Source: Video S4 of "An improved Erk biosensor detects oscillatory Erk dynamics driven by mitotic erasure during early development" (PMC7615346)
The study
The authors modified a fluorescent Erk reporter, the kinase translocation reporter (KTR), and made transgenic zebrafish and Drosophila carrying it, to follow Erk signalling downstream of growth factors such as Fgf in living embryos.

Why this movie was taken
It is part of the first tests of the modified reporter in whole zebrafish embryos. From the order of citation in the text, it shows a live, untreated transgenic blastula expressing modErk-KTR-Clover in all cells (ubiP promoter), probably in lateral view. There is a single greyscale panel showing the Clover signal. The reporter concentrates in the nucleus when Erk is inactive (nucleus brighter than cytoplasm) and moves to the cytoplasm when Erk is active (nucleus darker than cytoplasm). There is no separate nuclear marker. The printed clock runs from 0.0 to 128.8 min over 24 frames, about 5.6 min apart. The exact starting stage, the projection method and the scale are not given for this file.

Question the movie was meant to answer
Where in the embryo is the reporter nuclear or cytoplasmic, and does this change over time?

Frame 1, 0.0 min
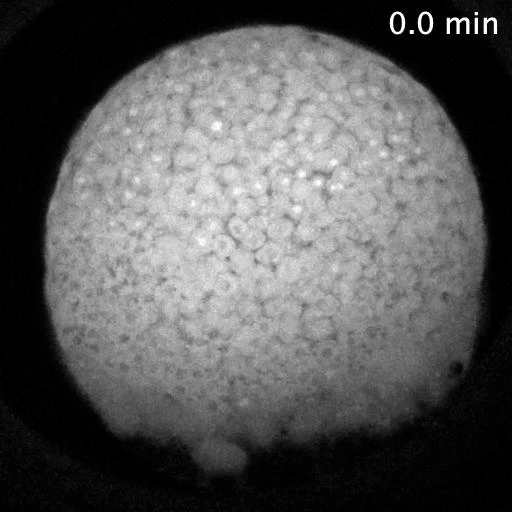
The zebrafish blastula is a cap of loosely packed cells on a large yolk, with a thin enveloping layer outside and a yolk syncytial layer beneath. In earlier work, Nodal signals from the yolk margin induce Fgf ligands in marginal cells. Fgf receptors then drive Ras, Raf, Mek and finally Erk, which helps specify mesoderm and endoderm. Active Erk phosphorylates the KTR, weakening its nuclear import and favouring export, so the reporter's location in each cell reads the balance between Erk and opposing phosphatases within minutes. The movie asks where endogenous signalling operates, with no drug or added ligand.

The embryo already appears divided into two signalling states. Toward the presumed animal pole, many cells hold modErk-KTR in compact bright nuclei, indicating low Erk activity. Nearer the margin, above the dark yolk, small round dark nuclei sit in brighter cytoplasm, indicating active Erk, as expected if Fgf is produced there. Between them, a few cells show clear rings around darker centres, while many have little nuclear contrast, through intermediate activity, mitotic mixing of the reporter or blur. Irregular dark clefts between cells are not nuclei. The active domain may be uneven around the margin, but one view cannot establish its dorsoventral pattern.

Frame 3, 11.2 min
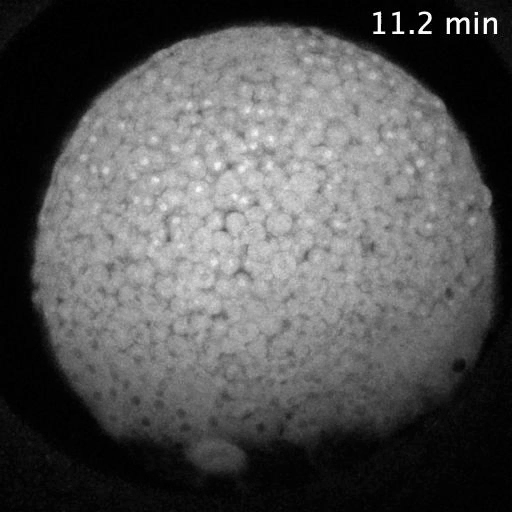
The embryo keeps its two signalling states while the cells carrying them turn over. In the animal half, modErk-KTR marks more distinct bright nuclei, especially along one flank, and a few now lie near the middle of the cap. This shows low Erk activity there, but more bright nuclei need not mean Erk is falling: late-blastula cells divide often, and each nucleus must re-import reporter after its envelope re-forms. Large, rounded cells with even fluorescence among them are probably mitotic. The clear dark-centred rings in the middle are mostly gone by 5.6 min, so those cells may have divided, moved or lost Erk activity; they cannot be tracked.

Just above the yolk, well-spaced round nuclei become distinctly dark by 11.2 min, after being faint at 5.6 min. If these are marginal blastomeres, Erk is active there, as Fgf signalling predicts. However, their smooth, boundary-free surroundings also fit yolk syncytial or enveloping-layer nuclei, and reporter excluded while nuclei re-form after division could look similar.

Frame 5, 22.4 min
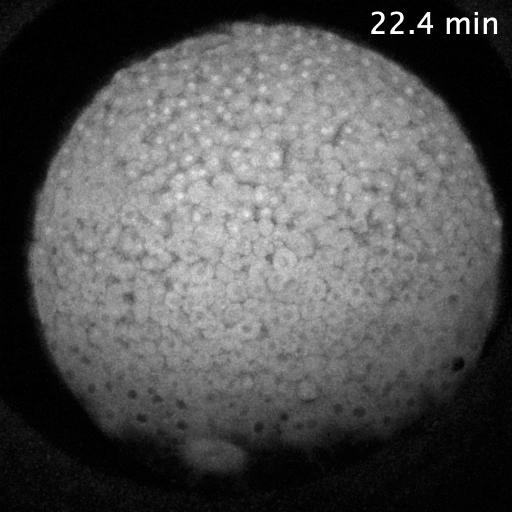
Erk-active cells now show more clearly in the tiers between the yolk margin and the middle of the cap. Several blastomeres there, scarce at 11.2 min, form rings of cytoplasmic modErk-KTR around round dark nuclei by 22.4 min. Marginal Fgf reaching several cell diameters inward would explain this, but cells that had just divided may simply have rebuilt nuclei that exclude the reporter again.

Low-Erk cells remain toward the animal pole, but the places that show it shift. Nuclei near the top, mostly indistinct at 11.2 min, become bright and roughly double in number, while the flank that held bright nuclei turns nearly even. The cell sheet drifts by less than half a cell diameter in these 11 min, so bulk drift alone does not explain the exchange. Local rounds of mitosis fit better than Erk switching: in a companion movie of a blastula with larger cells, nuclei lose their bright reporter and regain it as the cells become smaller.

Next to the yolk, several dark nuclei hold almost the same positions for 11 min. That persistence weakens my earlier explanation by brief post-mitotic exclusion; yolk syncytial nuclei or enveloping-layer cells in a long interphase remain plausible.

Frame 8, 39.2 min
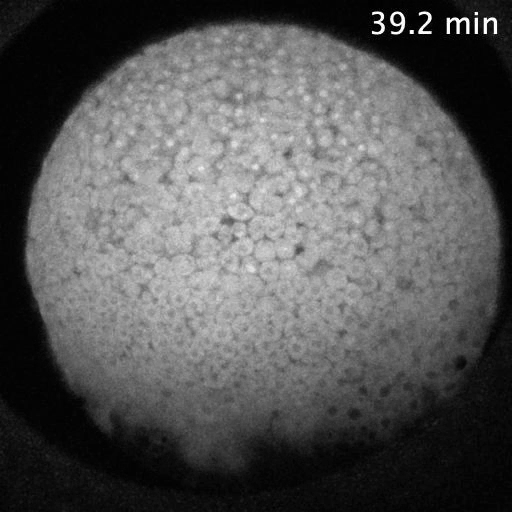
The embryo's Erk-active zone is now a more continuous belt of cells. Across the tiers above the yolk margin, many small, crowded blastomeres hold modErk-KTR around dark nuclei by 39.2 min, where only scattered rings stood out at 22.4 min. Continued Fgf signalling would sustain this, and so many neighbours excluding the reporter together makes my post-mitotic explanation less likely for the belt as a whole. Better optical contrast could still exaggerate the gain.

The animal half keeps bright, low-Erk nuclei throughout, while individual ones come and go. Between the two zones, large rounded cells with little nuclear contrast lie beside a few cells with bright or dark nuclei, so the boundary remains mixed rather than sharp.

Next to the yolk, most dark nuclei on one side vanish between 28.0 and 33.6 min, while those on the other side stay in place, so the embryo has not rolled. At the same time an oval, cell-like body at the yolk edge loses its darker centre, and by 39.2 min it is constricting into two lobes. Nuclear envelope breakdown in a local round of mitosis would explain both better than Erk loss; yolk syncytial nuclei are known to divide in synchronous rounds [PMC2873407]. A hazier overlying layer could also hide nuclei.

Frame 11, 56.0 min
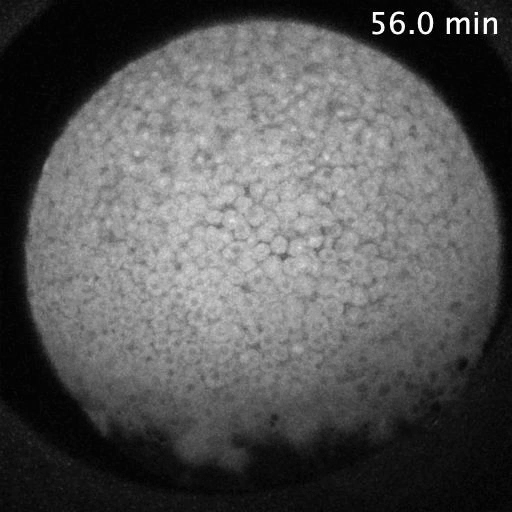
The animal-half cells are losing much of their nuclear reporter contrast, while Erk-active cells now sit closer to the middle of the cap. Many compact modErk-KTR nuclei are still bright at 44.8 min, fewer at 50.4 min, and only scattered, faint ones remain by 56.0 min. Modestly rising Erk could even out nucleus and cytoplasm, but few of these cells develop clearly dark nuclei, so full activation is not shown. A locally clustered round of mitosis, or cells shifting out of focus, would also fit.

Mid-cap, some rounded blastomeres that had little nuclear contrast at 39.2 min are replaced by cells with dark nuclei and brighter cytoplasm. Fgf acting farther from the margin could produce this mixed border; the cells also drift slightly toward the animal pole. The belt below persists, supporting sustained signalling there.

Beside the yolk, the loss of dark nuclei spreads along the edge: those near the middle fade by 44.8 to 50.4 min, and only some on the far side stay distinct, while the first side begins to show dark nuclei again by 56.0 min. The oval body there is now two lobes. A wave of mitosis through this layer would fit that order, but the nuclei stay hidden longer than a single mitosis should take, so haze or overlying cytoplasm may contribute.

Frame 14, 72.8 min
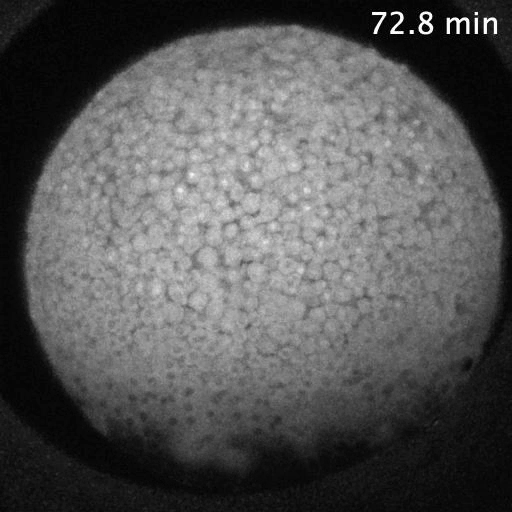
Some animal-half cells again concentrate modErk-KTR in their nuclei, so the earlier loss of contrast was not a lasting rise in Erk activity across the whole region. A few bright nuclei stand out at 61.6 min and more by 72.8 min, mainly in the lower animal half, on the flanks and into the middle of the cap. Nearest the animal pole, nuclei stay weak. Reporter re-import after a cluster of divisions would fit, as would cells coming back into focus; a brief Erk pulse is not excluded.

The mid-cap cells with dark nuclei seen at 56.0 min have largely given way to rounded cells with little contrast and some with bright nuclei. I therefore withdraw the suggestion that Erk activity was spreading inward. The Erk-active belt now reaches less far from the yolk. Bulk movement does not explain this: mid-cap cells hardly shift, and those above them drift toward the animal pole rather than the margin. Change within the cells, or in which layer is in focus, is likelier.

Beside the yolk, well-spaced dark nuclei reappear where they had vanished, clearly by 67.2 min, and near the middle by 72.8 min, following the order in which they were lost. That fits nuclei re-forming after division and says little about Erk in blastomeres.

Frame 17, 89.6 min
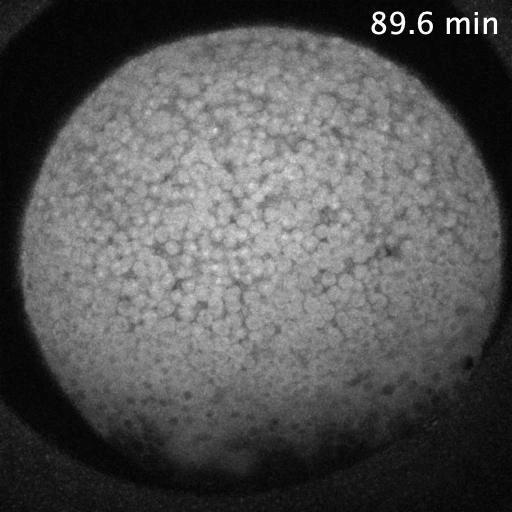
The embryo keeps low Erk activity in parts of the animal half and well into the middle of the cap, while the Erk-active cells remain confined toward the yolk. Bright nuclei now show mainly in the mid-cap: a small cluster stands out at 78.4 min, more cells on one side by 84.0 min, and softer, widely scattered ones by 89.6 min, whereas cells nearest the animal pole show few. Asynchronous division and cells shifting in depth explain this turnover better than repeated Erk switching, because few of these cells develop dark nuclei in between.

Loosely packed, rounded blastomeres with little nuclear contrast now reach slightly closer to the margin, and the belt of dark nuclei below them is fainter. Cells in these lower tiers drift toward the yolk by a fraction of a cell diameter, while animal-half cells drift the opposite way, so the sheet is spreading apart around the middle of the cap. Low-Erk cells may therefore be displaced slightly downward, but weaker contrast could also hide active cells. The yolk border barely advances, so epiboly is not shown.

Beside the yolk, the dark nuclei persist on both flanks in about the same number as at 72.8 min, so loss of reporter exclusion in that layer is not shown.

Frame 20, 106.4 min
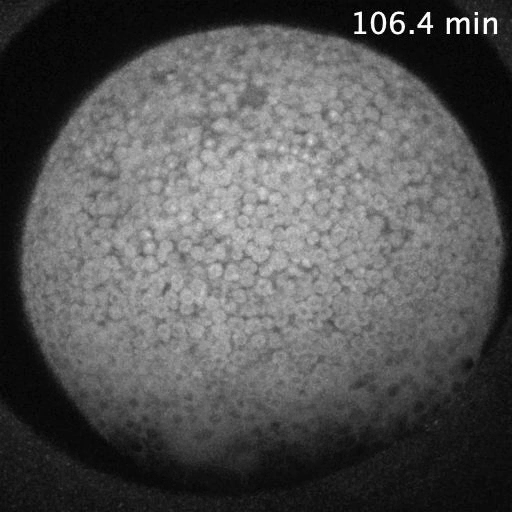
The embryo keeps low Erk activity in its animal half, while cells excluding modErk-KTR from their nuclei become easier to recognise in the tiers above the yolk. By 106.4 min, several rounded blastomeres in the lower mid-cap and along one flank form rings around duller centres, where most had looked even at 89.6 min; a few already show at 95.2 min. Fgf-driven Erk activity toward the margin would explain them, so the fainter belt I noted at 89.6 min probably did not mean lost signalling. However, rebuilding nuclei after division or a change in focus could also contribute.

Animal-half nuclei are mostly soft, with a few compact bright ones at 95.2 min, fewer distinct ones at 100.8 min and a small cluster at 106.4 min, again fitting local mitotic turnover or cells shifting in depth. The angular dark patch near the animal pole, faint at 100.8 min and stronger at 106.4 min, is too large for a neighbouring nucleus; it is probably a gap between cells or a weakly expressing cell, not an Erk response.

Well-spaced dark nuclei persist beside the yolk, whose border barely moves.

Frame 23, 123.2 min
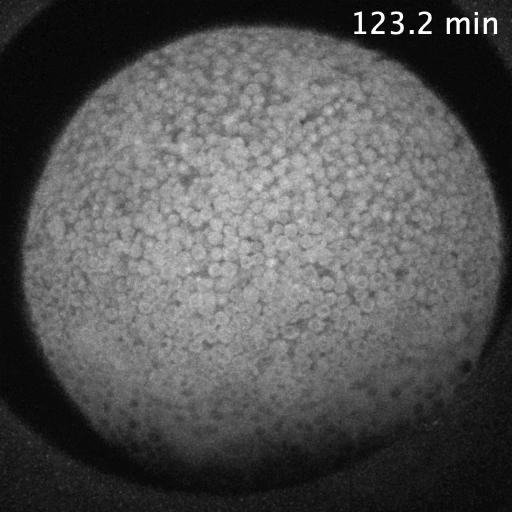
The embryo keeps Erk-active cells in the lower tiers of the cap, and they now show along both sides of the lower mid-cap rather than mainly one flank. By 123.2 min, several rounded blastomeres there hold modErk-KTR in rings around dark nuclei, which fits sustained Fgf input from the margin. Rings are fainter in the intervening frames, so this is not firm evidence that the domain has widened.

Most animal-half cells are rounded with nearly even fluorescence, and compact bright nuclei are sparse and brief: a mid-cap pair at 112.0 min is gone by 117.6 min. Low Erk is therefore less clearly shown here than before, but without widespread dark nuclei, mitotic mixing or blur remains likelier than activation.

The dark patch near the animal pole spreads, then breaks up by 123.2 min, favouring a shifting gap between cells over a weakly expressing cell. Dark nuclei beside the yolk largely hold their positions, again suggesting syncytial or enveloping-layer nuclei.

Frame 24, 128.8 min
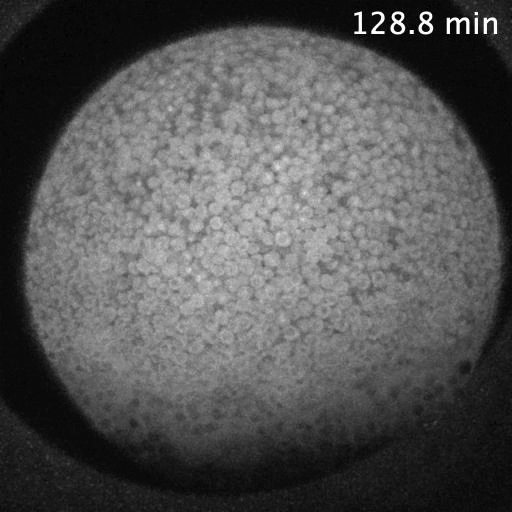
The embryo ends the movie with the same broad pattern: Erk-active cells in the lower tiers and little sign of activation toward the animal pole. Rounded blastomeres on both sides of the lower mid-cap still hold modErk-KTR around duller centres, consistent with continuing Fgf input. A few similar cells now lie farther into the mid-cap, including one large, conspicuous ring, but a handful in a single frame could be recently divided or newly in focus, so they do not show the domain spreading.

Animal-half cells remain mostly even. Several scattered bright points appear, two of them close together in the mid-cap; they may be small, newly re-formed nuclei importing reporter, although some look too small to identify as nuclei.

Dark gaps between animal-half cells have rearranged within one frame, supporting shifting intercellular space. Dark nuclei beside the yolk barely move. Overall, the regional difference persists for about two hours, but individual Erk histories remain unresolved.

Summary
In the zebrafish blastula, modErk-KTR reports the balance between Erk and opposing phosphatases in each cell: active Erk drives the reporter out of the nucleus. In earlier work, Nodal-induced Fgf ligands activate Erk near the margin; at 50% epiboly, phospho-Erk reaches nine to ten cell tiers but is relatively low in the two tiers nearest the yolk [PMC5791662].

The embryo begins with many bright, low-Erk nuclei in its animal half and faint dark nuclei toward the yolk. By 22.4 min, blastomeres in the lower cap form rings around dark nuclei, and by 39.2 min these make a fairly continuous belt. Animal-half nuclei lose contrast around 56.0 min. Some brighten again by 72.8 min, mainly away from the animal pole and into the mid-cap, probably through reporter re-import after division or cells shifting in focus. The belt looks fainter at 89.6 min, but rings return at 106.4 min and remain at 128.8 min. By then most animal-half cells are nearly even, with few compact bright nuclei and no widespread dark ones.

Beside the yolk, dark nuclei vanish first on one side (33.6 min), then near the middle (44.8 to 50.4 min), and return in the same order by about 56 to 73 min. The yolk border barely moves, while animal-half cells drift slowly away from it.

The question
The movie answers this partly. The reporter is nuclear mainly in the animal half, best seen at 22.4 and 28.0 min, and cytoplasmic toward the presumed margin, best seen at 22.4, 39.2, 106.4 and 128.8 min. This broad difference lasts about two hours, although late in the movie it rests more on the lower rings than on bright animal nuclei. Localisation changes locally, but I cannot separate Erk switching from mitosis or focus without a nuclear marker or tracking. Bulk drift is too slow to explain the fast changes. The movie shows neither a clear spread of the active zone nor its dorsoventral pattern, and does not prove that Fgf causes it.

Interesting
The loss and return of dark nuclei beside the yolk travels along the edge without any matching shift of the tissue. An oval, cell-like body there loses its dark centre when the first nuclei vanish, then constricts into two lobes. A mitotic wave in the yolk syncytial or enveloping layer would fit; syncytial nuclei are known to divide in synchronous rounds [PMC2873407]. My confidence is moderate, because nuclei stay hidden for over 20 min on the first side and haze could contribute. Nuclear labels and optical sections would test it, and Mek inhibition would show whether exclusion there needs Erk.

Bright animal-half nuclei appear in shifting clusters (22.4, 72.8 and 106.4 min). Neighbours may share cell-cycle timing, so reporter import would follow local rounds of division. A companion movie of a blastula with larger cells, where bright nuclei fade and return as cells become smaller, supports this. My confidence is moderate, because focus also changes. A histone marker with faster imaging would show whether brightening follows mitosis.

Animal-half cells have fewer compact bright nuclei at 128.8 min than at 22.4 min. Basal Erk might rise modestly, or reporter levels, import or image contrast might change; the cells are also smaller and the signal dimmer. My confidence in a real Erk change is low. Nuclear-to-cytoplasmic ratios with a nuclear marker, staged phospho-Erk staining and a phosphorylation-resistant reporter would separate these.

